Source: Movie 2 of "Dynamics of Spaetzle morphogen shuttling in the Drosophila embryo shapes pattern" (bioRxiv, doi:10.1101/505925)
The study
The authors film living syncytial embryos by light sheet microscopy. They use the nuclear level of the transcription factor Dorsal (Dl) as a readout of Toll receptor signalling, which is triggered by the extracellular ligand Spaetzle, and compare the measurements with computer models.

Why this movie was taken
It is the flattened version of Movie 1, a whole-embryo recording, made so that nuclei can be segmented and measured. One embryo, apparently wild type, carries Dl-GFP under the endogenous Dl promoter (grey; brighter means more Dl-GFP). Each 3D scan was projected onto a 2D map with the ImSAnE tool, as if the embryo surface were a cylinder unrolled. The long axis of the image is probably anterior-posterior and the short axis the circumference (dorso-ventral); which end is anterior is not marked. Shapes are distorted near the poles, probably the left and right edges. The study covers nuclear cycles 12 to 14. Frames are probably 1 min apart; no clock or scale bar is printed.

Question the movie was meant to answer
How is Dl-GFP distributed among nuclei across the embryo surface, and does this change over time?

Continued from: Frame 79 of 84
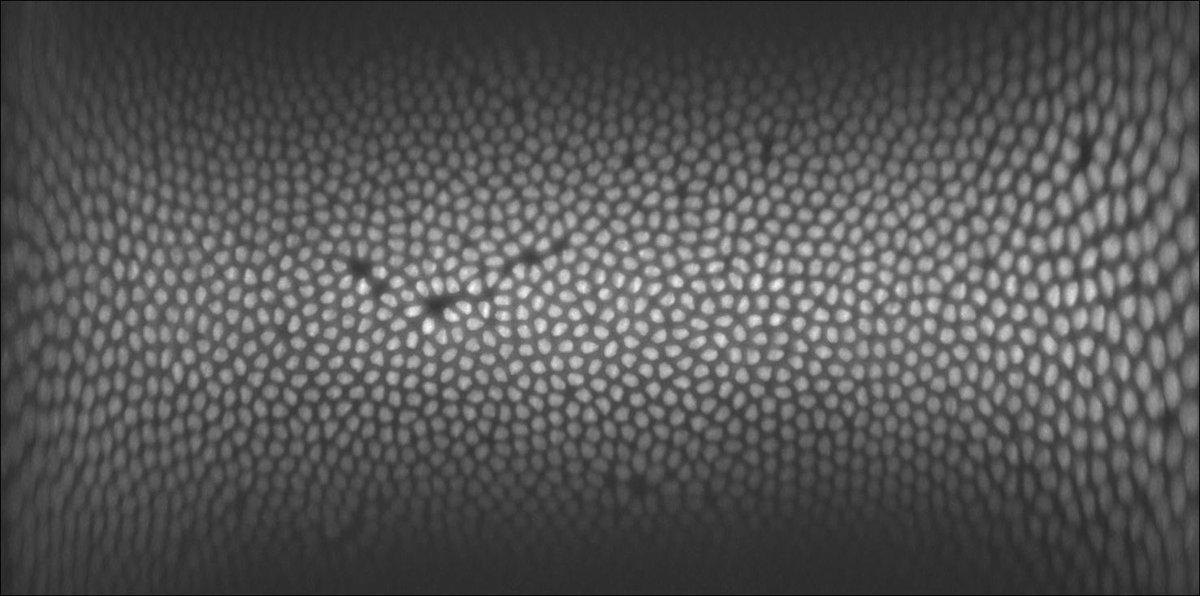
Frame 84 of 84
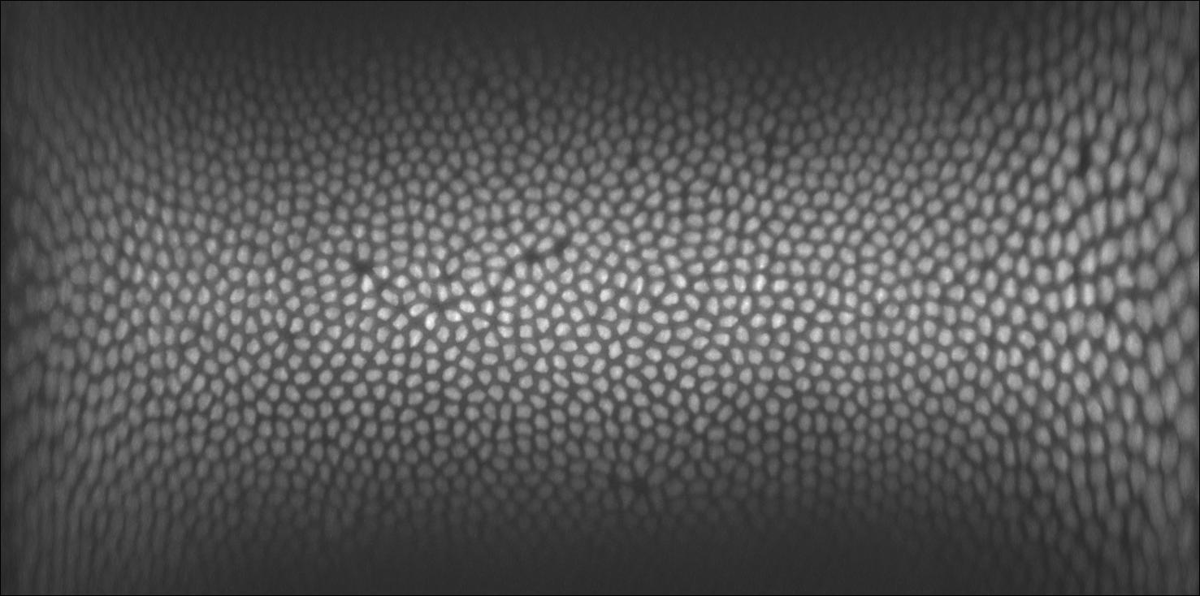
The embryo ends the movie still in interphase of probable cycle 14. Mid-embryo nuclei have kept Dl for about 39 frames, with no new mitotic wave and no ventral furrow. Across three rounds of mitotic loss, Dl returned each time to the same midline-centred pattern. This suggests that sustained, spatially biased Toll signalling repeatedly restores it, although Spaetzle itself is not visible.

The main change is local: the centre of the dark V closes. Its hole, already shrinking, loses most of its remaining area over frames 80 to 83 and is no more than an ordinary gap between nuclei by frame 84, while the far ends of the arms stay dark. No new nuclei appear in it: the same nuclei that lined its rim move a few micrometres or less toward one another until they meet. This favours a dip or wound-like gap being drawn closed over continued nuclear loss, and further weakens gastrulation as an explanation. Cortical tension or advancing cellularisation could do this, but membranes are unlabelled.

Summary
Toll signalling sets the dorso-ventral pattern by freeing Dorsal (Dl) from Cactus so that it can enter nearby nuclei. Here that readout is rebuilt after each of three nuclear divisions. Mid-embryo nuclei lose half their Dl-GFP contrast around frames 6, 20 and 39. Each loss spreads from the poles in a mitotic wave, probably as nuclear envelopes become leaky, and leaves Dl nearly even between midline and flank. Daughter nuclei re-import Dl within minutes, also from the poles inward. The fronts join at frames 12, 26 and 45, and nuclear density nearly doubles each time. The movie therefore probably runs from cycle 11 to cycle 14. At 1 min per frame cycles 12 and 13 last about 14 and 19 min; the clock on the companion whole-embryo movie gives nearer 11 and 15 min, so if it shows the same embryo the frames are somewhat closer together. Each refilling restores the same presumably ventral band, so Toll activity probably remains spatially biased throughout. From frame 45 nuclei fill, pack into a mosaic and become angular, keeping Dl for about 39 frames in mid-embryo. Neither another division nor gastrulation is seen.

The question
Nuclear Dl-GFP is highest in a band along the presumed ventral midline and falls through the flanks until nuclei are barely distinguishable from cytoplasm (frames 13, 26, 45 and 84). It changes greatly over time: it collapses at each mitosis (frames 7-8, 21-22 and 40-42), then returns. Unevenness along the long axis during refilling mostly reflects mitotic timing and largely evens out by frames 17, 34 and 48. Each frame here is stretched to its own brightest spot, which hides changes in level, but a companion plot gives this embryo's nuclear intensities on a fixed scale. There the midline level before each mitosis rises from about 130 in the first cycle to about 155-165 in the next two, and reaches a plateau near 180-185 in cycle 14 from about frame 54. Within cycles 13 and 14 the gradient also narrows: in cycle 14 its half-width falls by about a quarter while the midline holds and the outer flanks dim. Other work reports the same saw-tooth rise and fall but describes the width as constant (PMC4400154). What stays unclear is how much of the flank signal is free Dl, out-of-focus light or Dl bound to Cactus. The map probably spans only about half the circumference, so the dorsal side is not seen. Spaetzle is not visible.

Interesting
1. The last mitotic wave is about twice as fast as the previous one, travelling from the leading pole to its meeting point in about two frames against about four, although in other fly embryos these waves slow from cycle to cycle (PMC3813724). Cdk1 activation could be more synchronous in this embryo. The speeds are clear for this embryo, the cause is a guess; test with a Cdk1 sensor, histone marker and faster imaging.

2. Two midline nuclei lose Dl late in one cycle and four in the next, beside nucleus-free gaps. The four trace back to nuclei that refilled where the two had been, and most of them seem to divide in turn; small nuclei at their site then disappear by frame 68. Inherited DNA damage may delay mitosis and cause sinking, as damaged nuclei drop from the surface in a Chk2-dependent way in other fly embryos (PMC3566930). The delay is clear, the lineage likely, sinking a guess. Test with histone tracking, deep sections and *loki* (Chk2) mutants.

3. A dark V forms in the cycle 14 surface by frame 79, and its central hole shrinks steadily to nothing by frame 84 as the nuclei around its rim draw together. It could be a shallow dip left by lost nuclei and pulled shut during cellularisation. The closure is clear, the cause uncertain. Test with membrane and myosin markers, unprojected volumes and laser removal of a few nuclei.

